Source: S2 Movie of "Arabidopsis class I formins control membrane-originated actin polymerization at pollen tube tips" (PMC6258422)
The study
The authors use T-DNA insertion mutants of the formin genes AtFH3 and AtFH5, singly and combined, and image actin filaments, vesicles and the formins themselves in Arabidopsis pollen tubes germinated in vitro on solid medium.

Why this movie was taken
It is one of four matching photobleaching (FRAP) recordings (wild type, fh3-1, fh5-2 and fh3-1 fh5-2) made to examine vesicle dynamics. This one shows a single fh3-1 (AtFH3 mutant) pollen tube. Green is YFP-RabA4b, expressed from the Lat52 promoter, which marks transport vesicles. The apical and subapical regions were bleached for 3 s with 488-nm and 405-nm lasers, then imaged by confocal microscopy. One panel; frames 2 s apart, with a printed clock from -6 s to 192 s, so the first frames should precede the bleach (taking 0 s as the bleach, which is not stated). Scale bar 10 µm.

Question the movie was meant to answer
How does YFP-RabA4b fluorescence in the bleached region change over time in an fh3-1 pollen tube?

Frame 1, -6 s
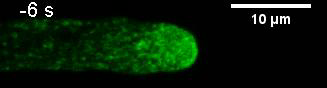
This is the tip of a single pollen tube, a cell that elongates only at its apex by fusing secretory vesicles that bring wall material and new membrane. YFP-RabA4b labels a Rab GTPase on these transport vesicles. In angiosperm pollen tubes generally, myosin carries vesicles forward along actin cables near the cortex of the shank; at the tip some fuse, while others, with endocytic membrane, return through the centre. Formins at the plasma membrane nucleate actin there, and earlier work linked AtFH5 to apical filaments. This tube lacks normal AtFH3 but should retain AtFH5.

Before the bleach, the mutant still gathers vesicles at its tip: RabA4b fills the apical dome for roughly 7 µm and is strongest along the extreme apical edge, where vesicles probably dock and fuse. Individual vesicles are too crowded to resolve there. Behind the dome, RabA4b thins into separate spots and short streaks, many running lengthwise, as expected of cargo on actin cables, though actin is unlabelled.

Loss of AtFH3 therefore hasn't abolished tip accumulation, but one frame cannot show turnover. Bleaching the apex and subapex will erase the resident signal, so any recovery must come from unbleached RabA4b arriving, mostly on vesicles, with some cytosolic exchange possible.

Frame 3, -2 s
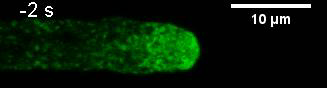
The tube appears to be growing, and its tip pool of vesicles holds steady while the vesicles around it keep moving. The apex advances about 0.25 µm in 4 s, while the bulges in the shank outline stay roughly in place, so elongation is likelier than drift of the whole cell. That is near 4 µm/min, though over so short a step the rate is rough.

RabA4b still fills the dome and remains strongest at the extreme apex. Behind it, the spots and streaks are rearranged every 2 s, too fast to match individual vesicles or tell forward from rearward traffic. The back edge of the dense zone shifts to and fro, with no net trend.

A constant pool amid this movement suggests that vesicle supply roughly balances loss by fusion and retrieval, even without normal AtFH3. The signal does not visibly fade under imaging, giving a stable baseline for the bleach.

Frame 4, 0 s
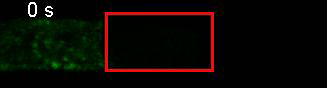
The bleach has destroyed the YFP on RabA4b in the apical and subapical cytoplasm, while the vesicles carrying it are probably still in place, now dark. The loss covers the whole dome and the subapex, about 11-12 µm back from the last visible apex. Only a trace near background remains, so this frame gives a near-zero start for recovery and supports taking 0 s as the bleach. It says nothing about secretion stopping, and with the tip outline lost, growth can't be followed for now.

The shank keeps its RabA4b spots right up to the bleach boundary, with several bright ones near one flank, so labelled vesicles are poised to enter. No clear signal has yet crossed that boundary. Because bleaching lasted 3 s, vesicles that entered during it would have been bleached too, and darkened ones may have moved back into the shank. Refilling from the boundary forward would point to transport along the tube; uniform brightening would suggest fast cytosolic exchange.

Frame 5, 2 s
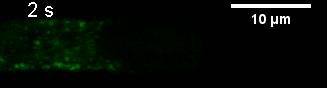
Labelled vesicles have started to enter the bleached zone, and they come in along the cell's edges. Within 2 s, RabA4b spots on one flank reach nearly 2 µm past the bleach boundary, implying roughly 1 µm/s, a plausible speed for myosin-driven cargo on cortical actin cables. The opposite flank shows only a fainter, shorter advance.

In the middle of the tube, the labelled zone has instead drawn back by 1-1.5 µm, leaving a concave front. Probably the central return stream is carrying darkened vesicles out of the subapex into the shank. Edges forward and centre rearward fit the reverse-fountain circulation of angiosperm tubes, so this basic pattern seems to persist without normal AtFH3, although one interval is thin evidence.

The dome shows only a very faint haze outlining the apex, too weak to count as vesicle delivery. It could be residual or cytosolic RabA4b, or slight reversal of YFP bleaching. The dome has no strong uniform brightening, so cytosolic exchange isn't refilling it quickly.

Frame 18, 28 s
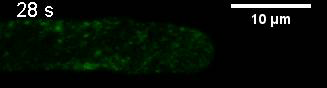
Labelled vesicles have refilled the bleached zone, leading along one flank of the subapex and reaching the dome more diffusely. By 10 s RabA4b spots on that flank are about twice as bright as the centre just ahead of the bleach boundary, and a fainter line of spots continues toward the apex; the opposite flank lags. By 14 s the whole width of the dome glows faintly while the subapical centre behind it is darker, and by 24-28 s spots occupy the apex and subapex. An even front from the boundary would have lit the central subapex before the dome, so this order favours delivery along the cortex, probably including cortex above and below the focal plane. The smooth early glow in the dome has no edge lead, so cytosolic exchange or unresolved vesicles could also contribute.

The central shank falls to about half its pre-bleach level while its flanks dim much less, consistent with darkened vesicles returning through the middle and mixing there. Circulation therefore persists without normal AtFH3.

The pool is far from rebuilt: the dome has about 17% of its pre-bleach signal, without a dense apical cap. The apex advances about 0.7 µm between 10 and 28 s, roughly 2-2.5 µm/min, so bleaching didn't stop growth.

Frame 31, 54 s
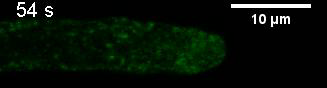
The vesicle pool at the apex is being rebuilt: the tube is again concentrating RabA4b in its dome instead of leaving it scattered. The dome brightens gradually, forms a distinct zone by about 40 s, and by 50-54 s that zone fills roughly the last 6 µm, close to its pre-bleach length. Its signal is only about 31% of the pre-bleach level, up from 17% at 28 s, so the pool has recovered its place before its labelled content. Labelled vesicles are arriving faster than labelled material leaves, probably as darkened vesicles fuse or are carried rearward.

The new pool is uneven. Its strongest patches lie along the flanks toward the rear of the dome, where cortical traffic would be expected to deliver vesicles before they spread inward. The extreme apical edge hasn't regained its earlier prominence.

The central shank dims only slightly further, and its flanks now dim too, as expected if labelled and darkened vesicles are mixing and labelled ones are moving into the tip. The apex advances about 1.3 µm in 26 s, near 3 µm/min, while the shank bulge stays roughly in place, so growth continues at about its pre-bleach pace as the pool refills.

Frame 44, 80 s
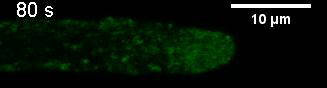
The tube has turned its patchy vesicle pool into a fuller, more even one, and is carrying it forward as it grows. At 54 s RabA4b was strongest in patches at the rear flanks of the dome; the middle then fills and brightens, mainly from about 72 s, and by 80 s the signal spans the dome's full width. Vesicles delivered along the edges have probably spread inward, while darkened ones fuse or leave.

The dense zone stays 6-7 µm long as the apex advances about 1.2 µm, near 2.7 µm/min. The pool thus moves with the tip, and growth remains steady without normal AtFH3. The extreme apical edge still lacks its pre-bleach prominence, so recovery may not be complete.

Around 66-72 s, RabA4b spots briefly form curved rows behind the dome, perhaps where vesicles turn inward from the cortex. The rear shank keeps its bright spots mostly at the edges, some large enough to be vesicle clusters or trans-Golgi compartments, around a dark centre.

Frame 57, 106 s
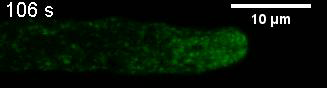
The tube is again concentrating vesicles against its growing apical surface, a feature missing since the bleach. From about 98 s RabA4b brightens along the extreme apical edge, unevenly, and stays there through 106 s, where vesicles probably dock and fuse. Labelled cargo has thus likely reached the site of secretion, though fusion itself isn't visible. The pool also keeps filling: the dome rises from about 40% to 47% of its pre-bleach signal, so recovery is under way rather than complete.

Behind this cap the labelled zone becomes granular and stretches back 9-10 µm, with a darker patch inside. Labelled vesicles may now be leaving the dome rearward, as the return stream would predict. By 106 s RabA4b spots also cross the middle of the shank, while bright spots along one edge have faded; mixing would explain this, but a focus shift could too.

The apex advances about 1.6 µm, near 3.7 µm/min, and moves faster before 94 s (about 4.2 µm/min) than after (about 2.9). The new dome is narrower and skewed toward one flank, so the growth axis may be turning slightly. The mutant retains vigorous, if not perfectly straight, growth.

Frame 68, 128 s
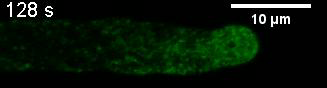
The tube has packed its vesicle pool back into a compact apical cap while growing steadily and still filling it. RabA4b that trailed 9-10 µm behind the apex becomes a fairly even dense zone of about 6 µm, with a clearer rear limit from about 118 s. Its length is near the pre-bleach value, while its signal rises only to about 52% of that level. The extreme apical edge stays modestly brighter than the dome interior for most of the interval, most clearly at 110-114 s and 126 s, approaching its pre-bleach prominence. Labelled vesicles thus keep collecting at the likely site of fusion, with dips such as that at 128 s.

At 120-124 s, bright RabA4b trails from the back of the dome into the central subapex, probably labelled vesicles joining the return stream. The rear shank's centre is dark again by 126-128 s, so its earlier brightening was temporary. A round gap about 1 µm wide in the dome from 124 s is probably an organelle that excludes RabA4b.

The apex advances about 1.3 µm, near 3.6 µm/min. The dome rounds out and bulges toward one flank, suggesting wall expansion there, still without normal AtFH3.

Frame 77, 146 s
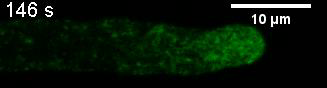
The tube adds labelled vesicles to its apical pool faster than it loses them, and lets the pool spread rearward as growth slows. The dome brightens from about 52% to 58% of its pre-bleach signal, mostly between 134 and 142 s. The dense RabA4b zone, about 6 µm long at 128 s, lengthens to 7-8 µm by 146 s and loses its sharp rear limit. The apical edge stands out at 130-138 s, then evens out with the brightening interior. At 142 s, bright strands run from the back of the dome into the subapex, consistent with labelled vesicles joining the return stream, although arriving cargo could look the same.

The RabA4b-free gap, presumably an organelle, moves from about 3 µm behind the apex at 128 s to within 1.5 µm by 134 s. A similar gap lies farther back at 136-138 s and then fades, perhaps by leaving focus. If it is one organelle, the dome's interior is stirred in both directions rather than flowing strictly rearward.

By 146 s, RabA4b spots again form an arch well behind the dome, as at 66-72 s, so vesicles may repeatedly turn inward there. The apex advances only about 0.7 µm, near 2.3 µm/min: slower than in the last interval, but within this tube's earlier range.

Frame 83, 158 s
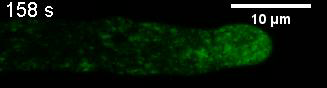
The tube draws its vesicle pool back behind a clearer rear limit and keeps growing. RabA4b, which trailed gradually into the subapex at 146 s, forms a sharply bounded, granular dome by 152 s. The dense zone shortens only slightly, to about 7 µm, so the rear boundary seems to loosen and tighten repeatedly around a fairly stable pool.

At 154 s, RabA4b-bearing strands link the back of the dome to the subapex. By 158 s they have become a bright cluster near the middle of the tube, about 9 µm behind the apex. This is probably a batch of labelled vesicles joining the return stream, although incoming cargo collecting there is possible. The arch behind the dome breaks up within 2-4 s, so it is a passing arrangement of vesicles, not a fixed structure.

The apex advances about 0.9 µm, near 4.3 µm/min, faster than in the last interval. A notch behind the bulging flank becomes clearer, supporting uneven wall expansion there.

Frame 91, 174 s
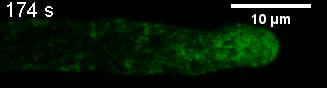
The tube keeps its vesicle pool circulating rather than building it further. The bright RabA4b cluster behind the dome at 158 s joins a broad tongue reaching nearly 10 µm behind the apex at 160 s, then frays into oblique strands by 164 s and disperses. This fits a batch of vesicles joining the return stream, but incoming cargo remains possible because individual vesicles can't be followed.

Inside the dome, a RabA4b-poor gap lies within 2 µm of the apex at 164 s, appears as an oblique streak farther back at 166 s, and has nearly gone by 168 s. If this is one organelle, it moved rearward at roughly 0.5 µm/s, consistent with central backflow. By 174 s the rear of the pool is perforated by dark gaps, while the front 5 µm stays fairly even.

The apex advances about 1 µm, near 3.6 µm/min. Without normal AtFH3, growth continues as the pool is rearranged, with no clear further recovery and no lasting bright apical edge.

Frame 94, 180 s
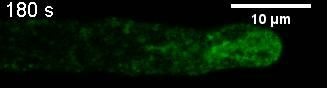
The tube appears to be sending labelled vesicles back through its centre, so the pool is reshaped rather than enlarged. The perforated rear of the dome at 174 s resolves into oblique strands by 176 s. By 178-180 s these merge into a central RabA4b tongue tapering to a bright patch nearly 9 µm behind the apex. Much of the rear dome along the bulging flank dims, probably because vesicles are funnelled inward there or because organelles exclude them.

Farther back, a central RabA4b cluster stays about 12 µm behind the apex through 176-178 s, then draws out into a lengthwise streak about 13-17 µm behind it by 180 s. If this is the same cargo, it moved rearward at roughly 0.4-0.6 µm/s on average, mostly in the last 2 s, so its motion is uneven. RabA4b features in the central subapex also shift rearward on average from frame to frame, which strengthens the case for central backflow without normal AtFH3, although the cluster changes shape at each step.

The front dome keeps its signal, apart from small gaps, as the apex advances 0.3-0.4 µm, near 3.5 µm/min.

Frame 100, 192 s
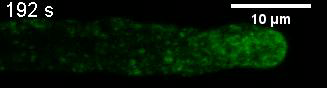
The tube sheds a batch of vesicles from the back of its pool, then closes the gap and keeps growing. At 182-184 s a dark band separates the rear of the central RabA4b tongue from the front dome. The detached patch shifts back about 1 µm and disperses by 188 s, consistent with vesicles leaving in the return stream. RabA4b then spans the dome again, with a weaker tail reaching about 10 µm behind the apex. Lengthwise strands reappear there at 190 s, but their direction is unclear. The apical edge stands out again, most clearly at 184 s.

The apex advances about 0.7 µm, near 3.3 µm/min, within its usual range.

Over the whole recording, the bleached subapex refills first along one flank, a dense apical pool reappears by about 54 s, and its signal keeps rising until about 142 s, from 31% to nearly 60% of the pre-bleach level, where it stays. This tube can therefore deliver, gather and recirculate vesicles without normal AtFH3, perhaps helped by AtFH5. The pool's label never fully returns; some of it was destroyed by the bleach, so this alone does not show a smaller vesicle supply.

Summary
A pollen tube grows at its apex by fusing secretory vesicles there. In angiosperm tubes generally, vesicles move forward along cortical actin, and unused ones return through the centre (PMC7744591). In this fh3-1 tube, RabA4b vesicles filled the apical dome before the bleach (-6 to -2 s). Bleaching erased the apical and subapical label (0 s). Labelled vesicles entered along one flank by 2 s, advancing at roughly 1 µm/s, while the central front drew back. They were scattered through the tip by 24-28 s, formed a dense apical zone by 50-54 s and spanned the dome by 80 s. The pool kept gaining label until about 142 s, then held level. The apical edge was enriched again for most of 98-138 s and intermittently afterwards. Vesicles repeatedly trailed from the pool's rear (120-124 s, 154-190 s), probably into the central return stream. The apex advanced about 10.8 µm in all, averaging 3.3 µm/min, so growth continued without normal AtFH3, perhaps supported by AtFH5.

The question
RabA4b fluorescence falls to near background at 0 s and returns first along one flank of the subapex (2-14 s), with a diffuse glow in the dome. Followed with the moving tip, dome signal reaches about 17% of its pre-bleach level at 28 s, 31% at 54 s, 40% at 80 s, 47% at 106 s and 58-60% from about 146 s on, without full recovery. Label destroyed by the bleach probably accounts for part of the shortfall. Fading during imaging is unlikely to dominate, because the total signal in view keeps rising. Measured the same way, the wild-type tube reached 43% at 28 s and about 77% by the end; fh5-2 and fh3-1 fh5-2 reached 25% and 22% at 28 s and 74-80% by the end. This fh3-1 tube therefore recovered most slowly and least, even compared with the double mutant. With one tube per genotype, that cannot be assigned to AtFH3. This tube also had the dimmest shank relative to its dome before the bleach, so a smaller labelled reserve could explain part of it.

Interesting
1. The apex outgrows the bleached region: it advances almost as far as that region was long (about 11 µm). A fixed measuring area peaks near 40% and drifts down to about 32%, while the dome itself rises to 60%. A fixed area thus turns over just because the tip leaves it. I am confident of this; analyses should report tip-following areas too.

2. The tube narrows as it grows, by about 15% measured 3 µm behind the apex, with a notch behind one flank. The wild-type and fh5-2 tubes narrow similarly, so loss of AtFH3 is an unlikely cause. The bleaching light or culture conditions may have disturbed secretion or wall stiffness; test with unbleached tubes and a pectin stain.

3. Vesicles may leave the pool in batches, as at 154-158 s and 178-188 s. The wild-type tube shows similar bright tongues behind its dome (around 128-140 and 172-192 s), so this is probably ordinary recycling, perhaps gated by changing actin at the rear of the dome. Confidence is low to moderate because vesicles cannot be followed individually; test with faster imaging of RabA4b and actin together, or photoactivation in the dome.

